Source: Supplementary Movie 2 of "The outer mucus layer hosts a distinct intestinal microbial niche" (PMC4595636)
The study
The authors compare bacteria living in the outer mucus layer of the mouse large intestine with the same species in the intestinal lumen, using mice with simple, defined microbiotas.

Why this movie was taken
It is one of three movies of GFP-expressing E. coli MG1655, a motile strain, in different surroundings; this one is in colonic outer mucus. A germ-free C57BL/6 mouse was colonized with this strain alone. Colon was taken out, luminal contents gently removed, the basolateral side stained with Hoechst, and the tissue glued to a slide, immersed in water and imaged at once by two-photon microscopy. One fixed x-y plane about 50 µm above the epithelial surface was filmed. Green should be the GFP bacteria; the paper does not say what the cyan and orange signals are (Hoechst and second harmonic signals were also collected). Single panel, 1 s between frames, 5 min in total, clock apparently min:s (00:00 to 05:00), played at 15 frames per second. Scale bar 20 µm.

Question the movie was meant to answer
How do the bacteria behave in the outer mucus over five minutes, and do they change position?

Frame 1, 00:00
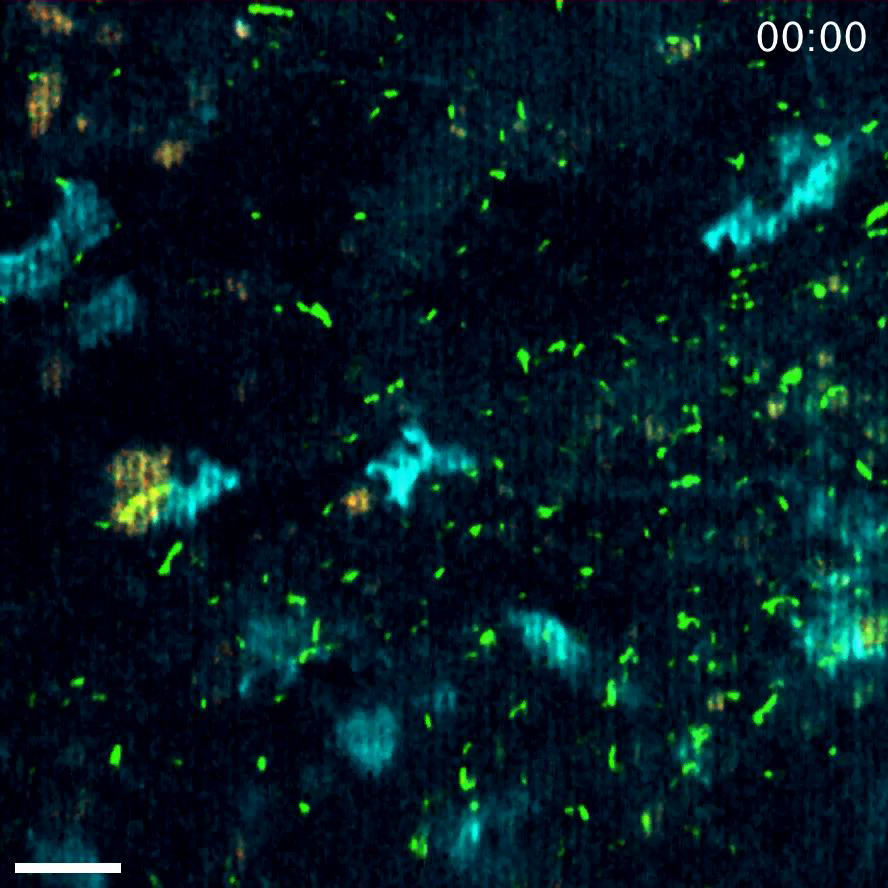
The outer mucus of the mouse colon is a hydrated gel of secreted mucin, mainly Muc2 from goblet cells. In colonized mice, the inner layer is known to be dense and to hold most bacteria off the epithelium, while the outer layer is looser and habitable. Here its only resident is E. coli MG1655, a flagellated strain whose cells typically swim at tens of µm/s in liquid. The gel could let them swim, trap them in its mesh, or hold them by adhesion, and it could itself flow and carry them. At one frame per second, a free swimmer should jump many body lengths or leave the plane between frames, whereas a held cell should reappear in place.

At the start, GFP-expressing bacteria are scattered through the gel about 50 µm above the epithelium, mostly as separate short rods with some small clusters and longer forms, perhaps dividing or touching cells. They are denser on one side of the field and form no continuous biofilm. The irregular bodies among them, many 10–20 µm across, are far larger than bacteria and are unassigned; shed host cells or luminal debris are possible. Faint spots may be cells partly out of the plane. One frame cannot show whether any cell is moving.

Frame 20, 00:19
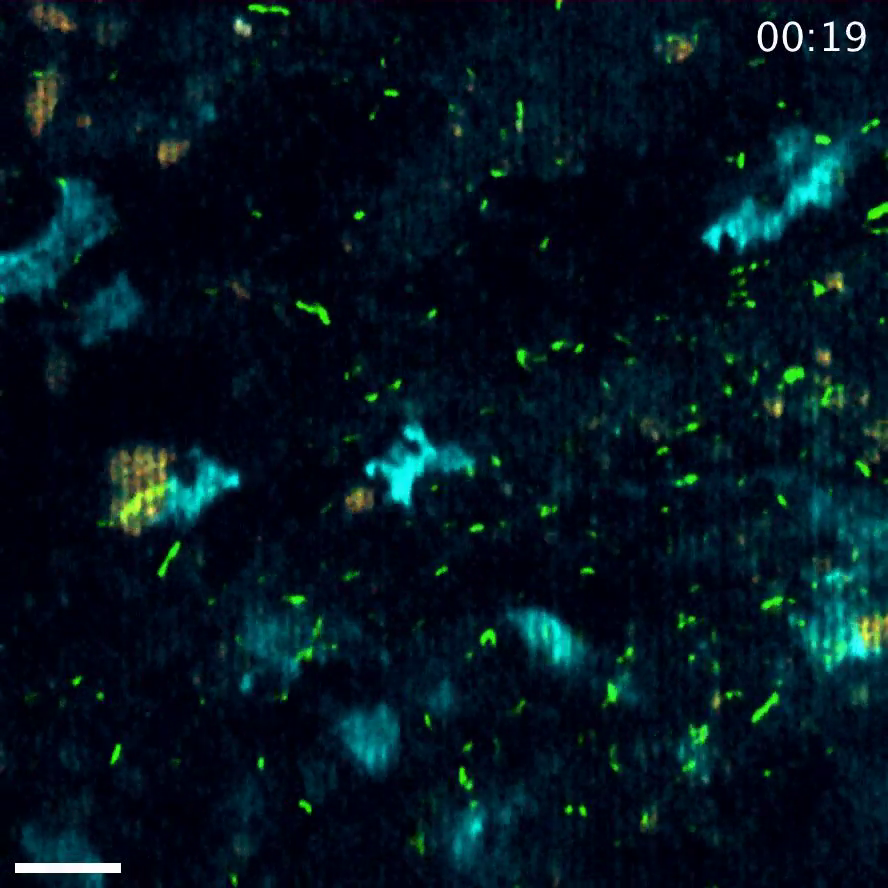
Most of the E. coli are held in place by the mucus, neither swimming through it nor drifting with it. The same short rods, bent forms and small groups reappear throughout these 19 s, displaced by only about 0.2 µm. Loss of flagellar activity alone would not explain this: in water, even a non-swimming cell this size should diffuse several micrometres and tumble to new orientations. The gel therefore probably confines the cells, by mesh trapping, adhesion to mucin or both, which the movie cannot separate. The large unassigned bodies move by the same 0.2 µm, so the gel is not flowing appreciably.

The main change is in the GFP signal, whose visible area falls by about 45%, fastest in the first seconds, while the signal from the unassigned bodies falls far less. The faintest bacteria drop out of sight and the bright ones look thinner, but hardly any new cells take their place. A mass departure is therefore unlikely, since neighbours stay put. A steep early loss that then slows fits partial bleaching, although a small focal shift could contribute and a few mobile cells cannot be excluded.

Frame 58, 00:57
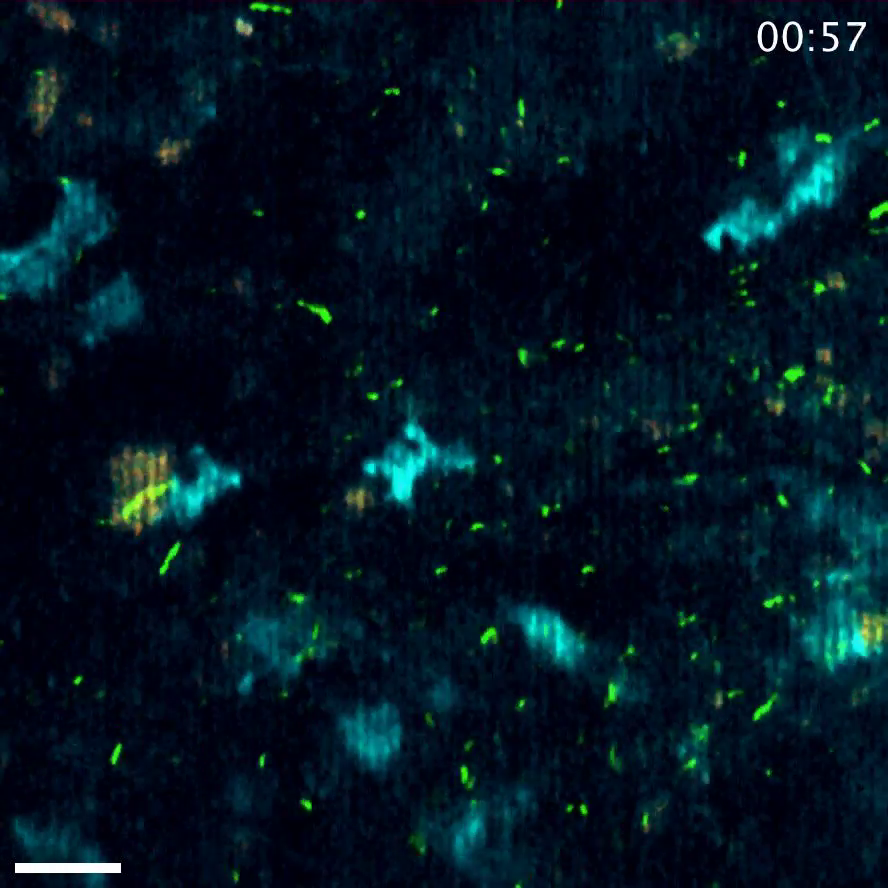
The mucus still holds the E. coli almost completely still, now for nearly a minute. Recognisable rods, pairs and bent forms persist through this interval with no visible runs or turning. Their displacement is only about 0.2 µm, and the large unassigned bodies shift by the same amount. The whole specimen is therefore probably creeping or settling slightly, rather than cells moving through the mesh. The longer hold makes a brief pause between swimming runs an unlikely explanation for most cells, but it does not show whether their flagella are turning.

The GFP signal keeps fading, more slowly than at first, with its visible area down by about another quarter and almost no new cells in view. Signal loss in bacteria that remain where they were explains this better than cells leaving. The hooked form below the centre looks arched in one frame and compact in the next; fine striping of the scan sweeps across all the cells and causes much of this flicker, so it is not evidence that the bacterium bends or rocks.

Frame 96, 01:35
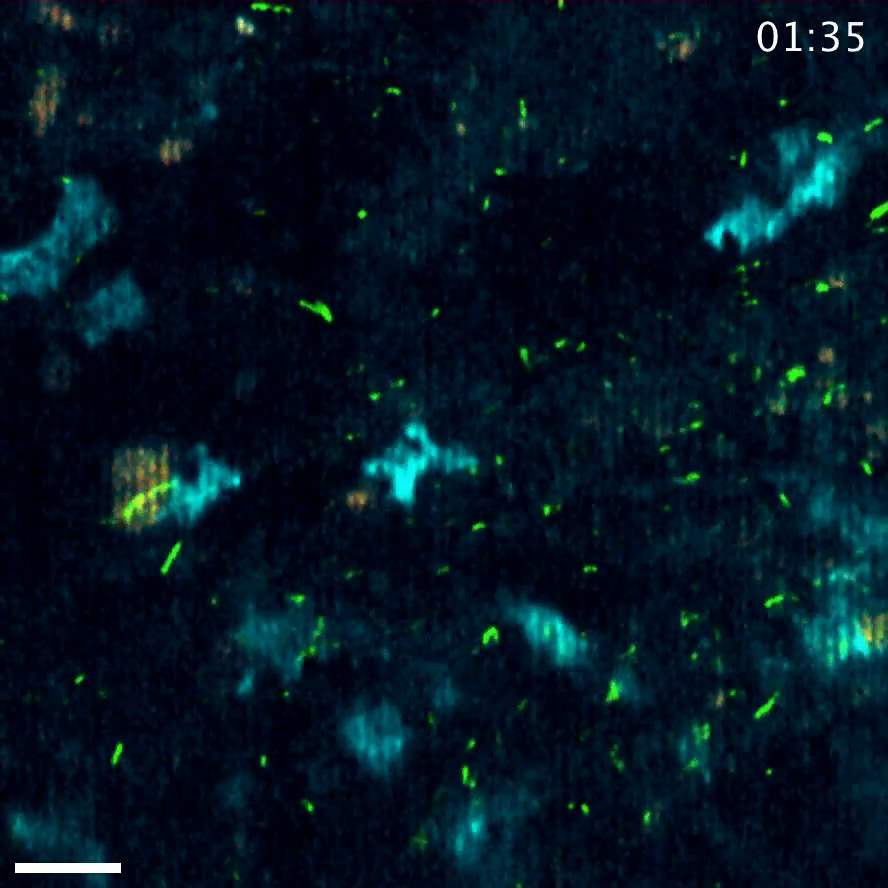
The mucus gel continues to hold the E. coli, and over these 38 s it behaves as a solid support rather than a fluid. Individual rods, the row of three near the centre and the bacteria beside the large unassigned bodies keep their spacing and their angles. The common displacement is only about 0.3 µm, and the large bodies share it. This again fits slow creep of the gel or settling of the tissue carrying everything together, and no bacterium visibly swims through the mesh.

The GFP signal declines further but more gently, by about a sixth in visible area, and it does so in place. The surviving bacteria keep the same outlines, the hooked form included, so they become dimmer without changing posture. With almost no replacement by new cells, the fading looks like reduced signal across the field rather than cells escaping, while a small depth shift remains possible. Whether the flagella are turning remains unseen.

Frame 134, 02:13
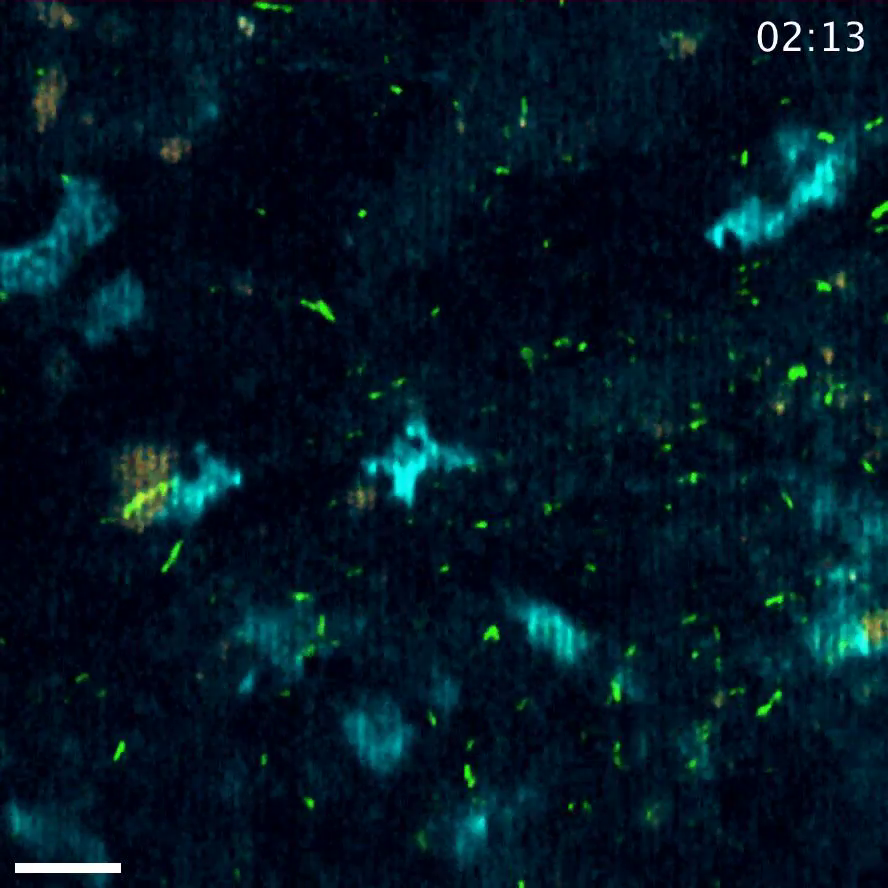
The mucus still confines nearly all the E. coli, now for more than two minutes, and no recognisable cell makes a directed run. The single rods, the pairs and the group beside the upper large body keep their arrangement, with a shared displacement of about 0.4–0.5 µm. The large bodies move the same way by the same amount, so slow gel creep or tissue settling still explains this better than swimming.

The fading of GFP has nearly stopped, with visible area down by only a few per cent in this interval. Apparent changes in single cells, such as the left member of the central row of three looking rounder, come and go from second to second with the scan striping, and the averaged outlines do not turn. A small GFP-positive spot in the sparsely populated upper centre is a rod that occupied the same place at the start and has been faint since, so it is a held cell rather than an arrival. Most cells therefore show no measurable local freedom at this resolution.

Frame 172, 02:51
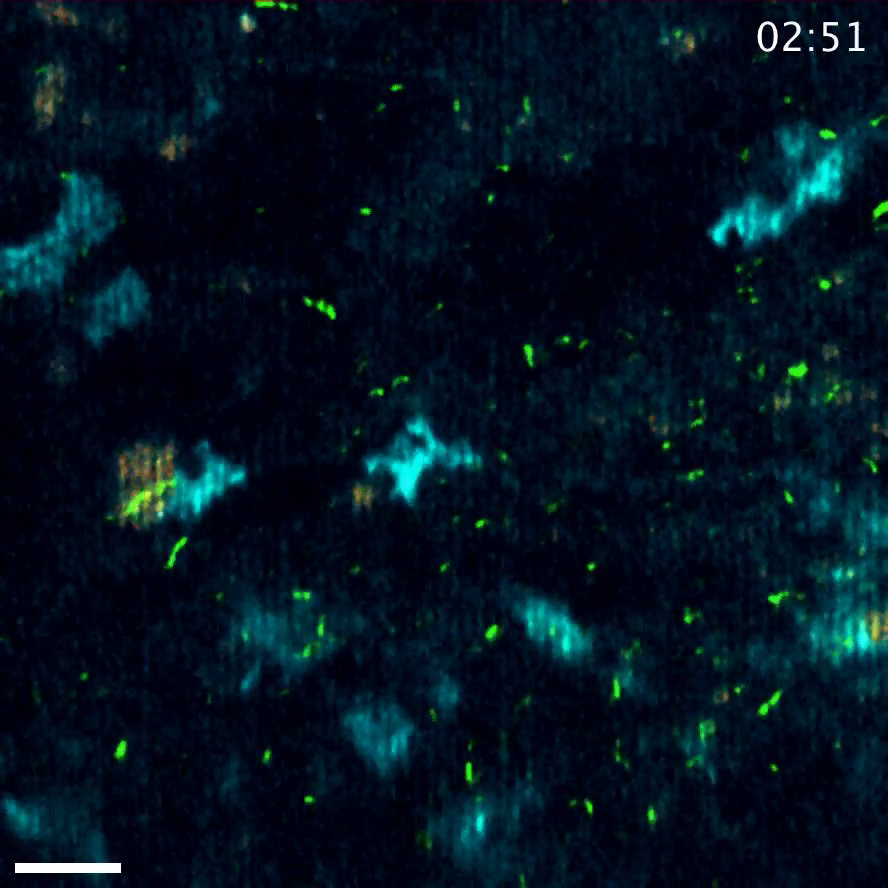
The mucus gel still carries the E. coli as passive passengers. Over these 38 s, bacteria and large bodies again shift together by about half a micrometre, and the cells keep their neighbours without visible runs. Most of this comes in one quick slip at about 02:37–02:42, when the whole field jumps by roughly 0.5 µm at once. Tissue or gel slipping against its mount, or the stage itself, is a likelier source of such a step than smooth creep. In water, even a non-swimming cell would typically diffuse more than 10 µm in nearly three minutes, so continued confinement remains the best explanation for the unchanged arrangement.

The GFP signal is now at its lowest so far, with about a third of the starting visible area, but it is hardly falling any more. Nearly all bacteria still visible occupy places where one was seen at the start, so the population has thinned in signal without being exchanged. The segmented group above and left of the centre looks more beaded as it dims, but this is too quick for new division, and the group keeps its length and angle.

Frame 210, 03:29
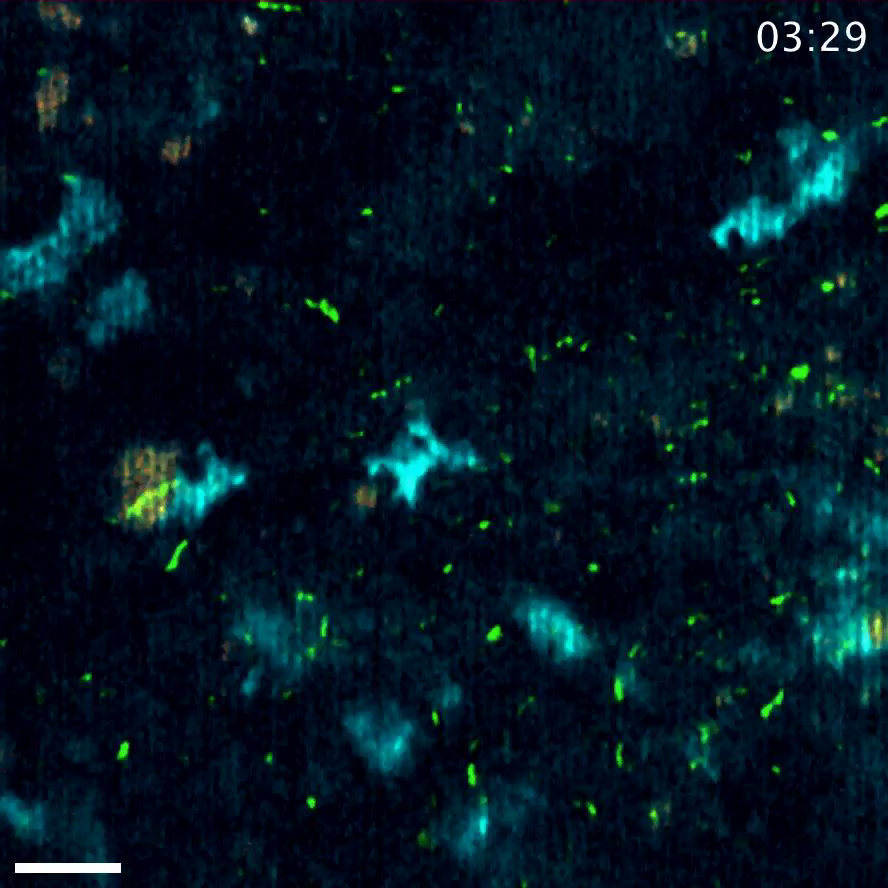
The mucus still holds the E. coli in place, now for three and a half minutes. Over these 38 s the bacteria shift together by about half a micrometre, and the large bodies move exactly with them. That is roughly 0.01 µm/s, about a thousandfold slower than typical swimming. From about 03:10 one component of this movement turns back, partly in a 0.3 µm step near 03:25, so one-way settling cannot be the whole cause; elastic gel movement or drift of the specimen is likelier. Because this strain is the only colonist and its cells sit mostly apart, the restraint does not depend on other microbes. Host mucin is probably the main scaffold, although material made by E. coli could contribute.

The GFP signal stops falling and begins to recover, its visible area rising by about a sixth in the same cells. Permanent bleaching cannot produce a rise, so depth, illumination or a reversible loss of GFP fluorescence must contribute. The segmented group above and left of the centre is no more divided than before, so its beading was not progressive separation of cells. No bacterium makes a visible run.

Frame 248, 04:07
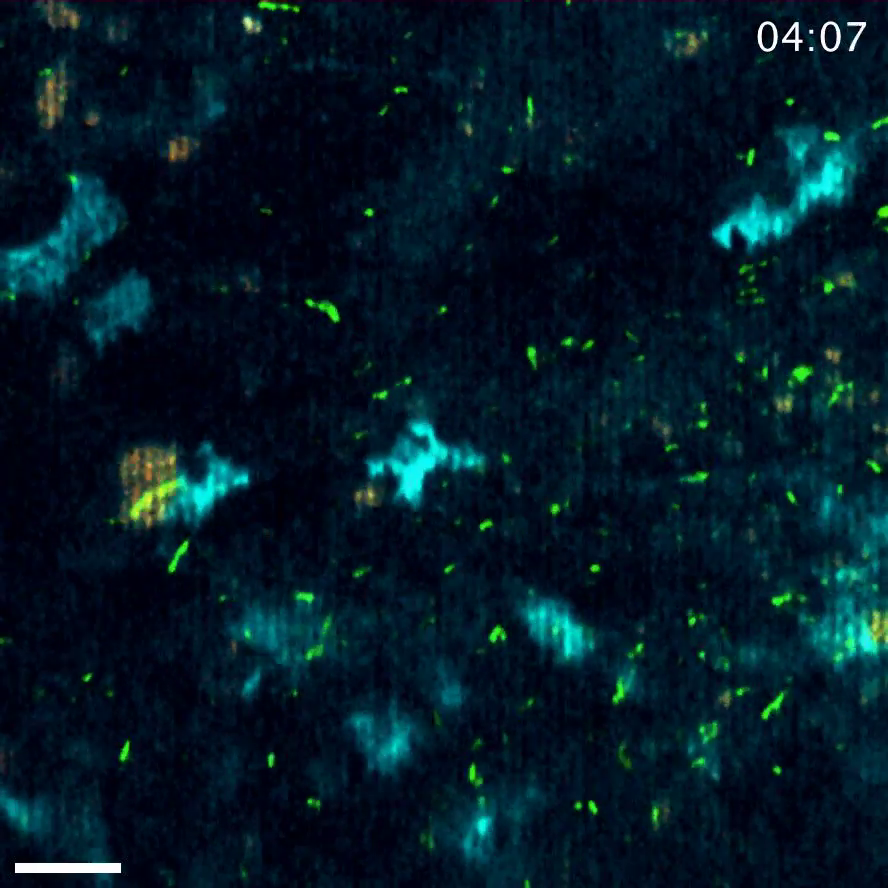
The mucus still holds the E. coli in place past four minutes. Over these 38 s, bacteria and large bodies again move together, by only about 0.2–0.3 µm, and no cell makes a visible run. Part of this is another small shared step near 03:50, which again suggests tissue or specimen shifting as a whole.

What changes is how clearly the held cells can be seen. The GFP signal recovers by a further eighth in visible area, and more cells become distinct beneath the upper large body and toward the lower right. They lie where bacteria were visible at the start, and no approach paths are seen, so these are trapped cells regaining signal rather than new arrivals. Two spots in the crowded side of the field look like one continuous short rod; scan striping had cut a single form, or two touching cells, into beads. The hooked form and the rods near the lower elongated body keep their outlines and angles apart from the same flicker, giving no sign that cells rock within the mesh.

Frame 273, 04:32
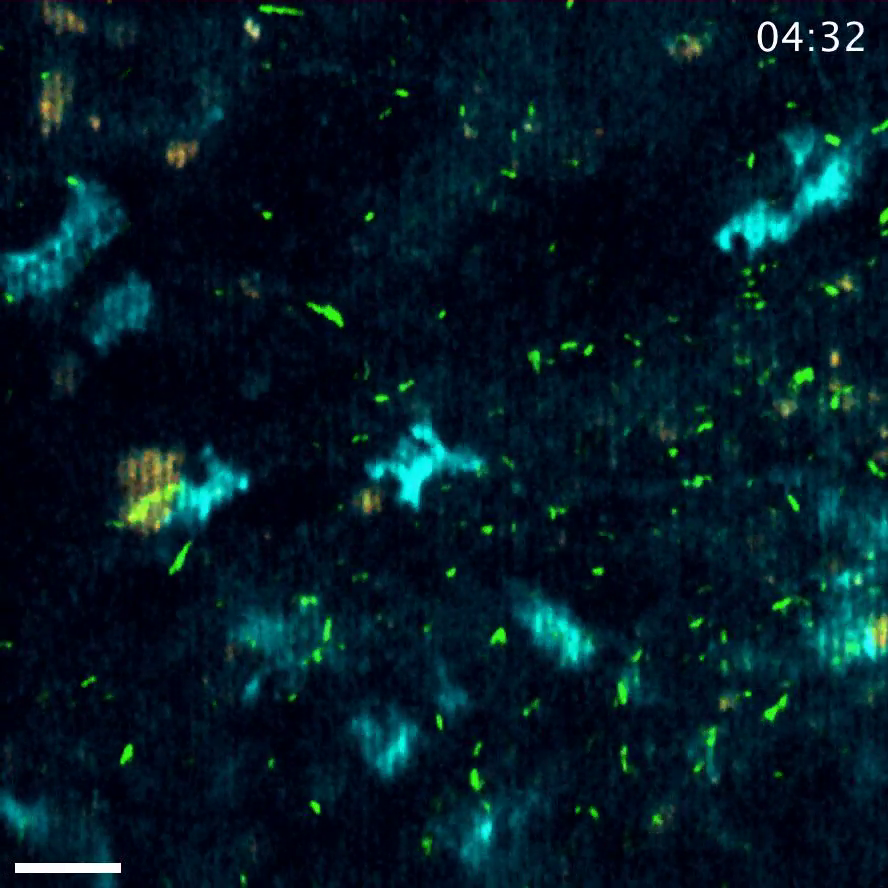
The mucus keeps the E. coli confined through four and a half minutes. Over these 25 s, recognisable rods and large bodies move the same way by about 0.7–0.8 µm, and neighbours keep their spacing, so the gel or tissue is still carrying its contents, somewhat faster than in the preceding intervals.

The GFP signal strengthens by about a third in visible area, the clearest recovery so far. A rod beside the lower central large body becomes clear, but it has occupied that spot since the start and had only faded, so it was not an arrival. Several small cells in the sparse upper centre likewise brighten where they were seen earlier. Beside the diffuse large body left of centre, the oblique form and the upright rod next to it flicker from second to second, yet both are brighter on average and neither turns. Recovery in place across the field fits a shared change in depth, illumination or GFP fluorescence better than exchange of cells. Whether trapped cells are turning their flagella remains unseen.

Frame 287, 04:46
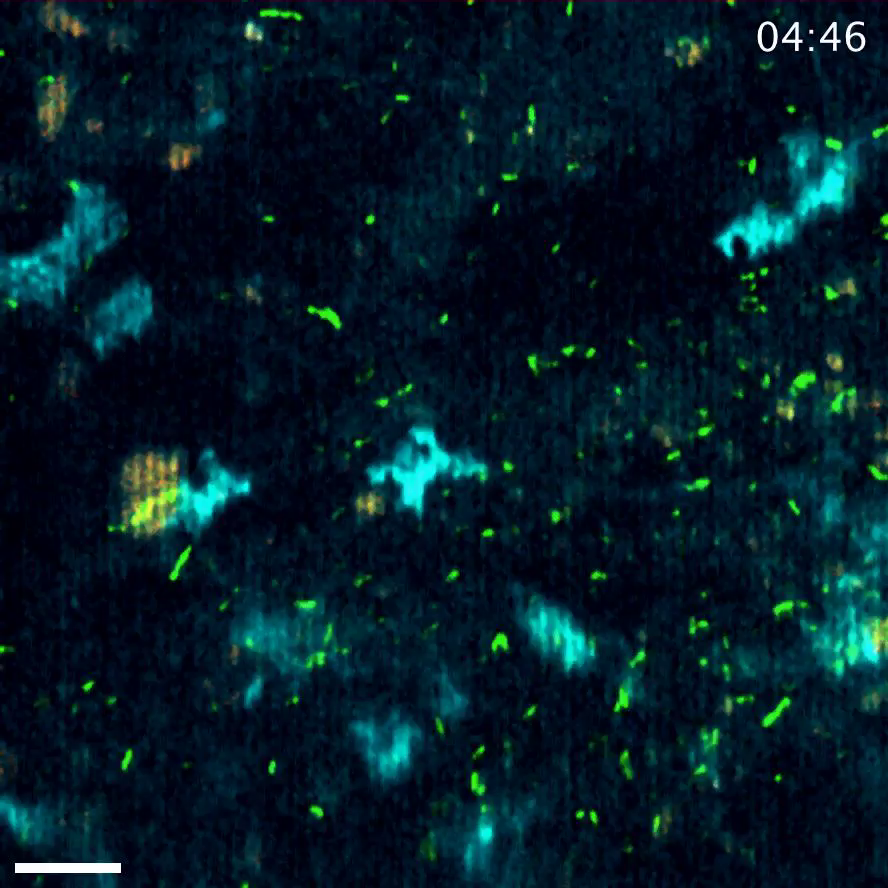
The mucus still carries the *E. coli* as embedded passengers, with no visible runs or exchange of neighbours in these 14 s. Recognisable rods and large bodies move the same way by roughly 0.7–0.8 µm. Most of this is not steady creep but a shared slip of about 0.5 µm at 04:42–04:47, after which the arrangement is intact. Because the bodies move with the bacteria, a shift of the whole gel, tissue or specimen is the likely cause, and even during the slip the speed is far below typical swimming.

The GFP signal rises by another fifth in visible area, and several rods become clearer in place in the upper centre and lower right. They match cells seen earlier at the same sites, so they too were already held. The hooked form below the centre switches between a compact shape and an arch within seconds, and the upright rod beside the diffuse large body dims and recovers. Striping of the scan makes cells all over the field flicker in this way, so it does not show local rocking of trapped bacteria.

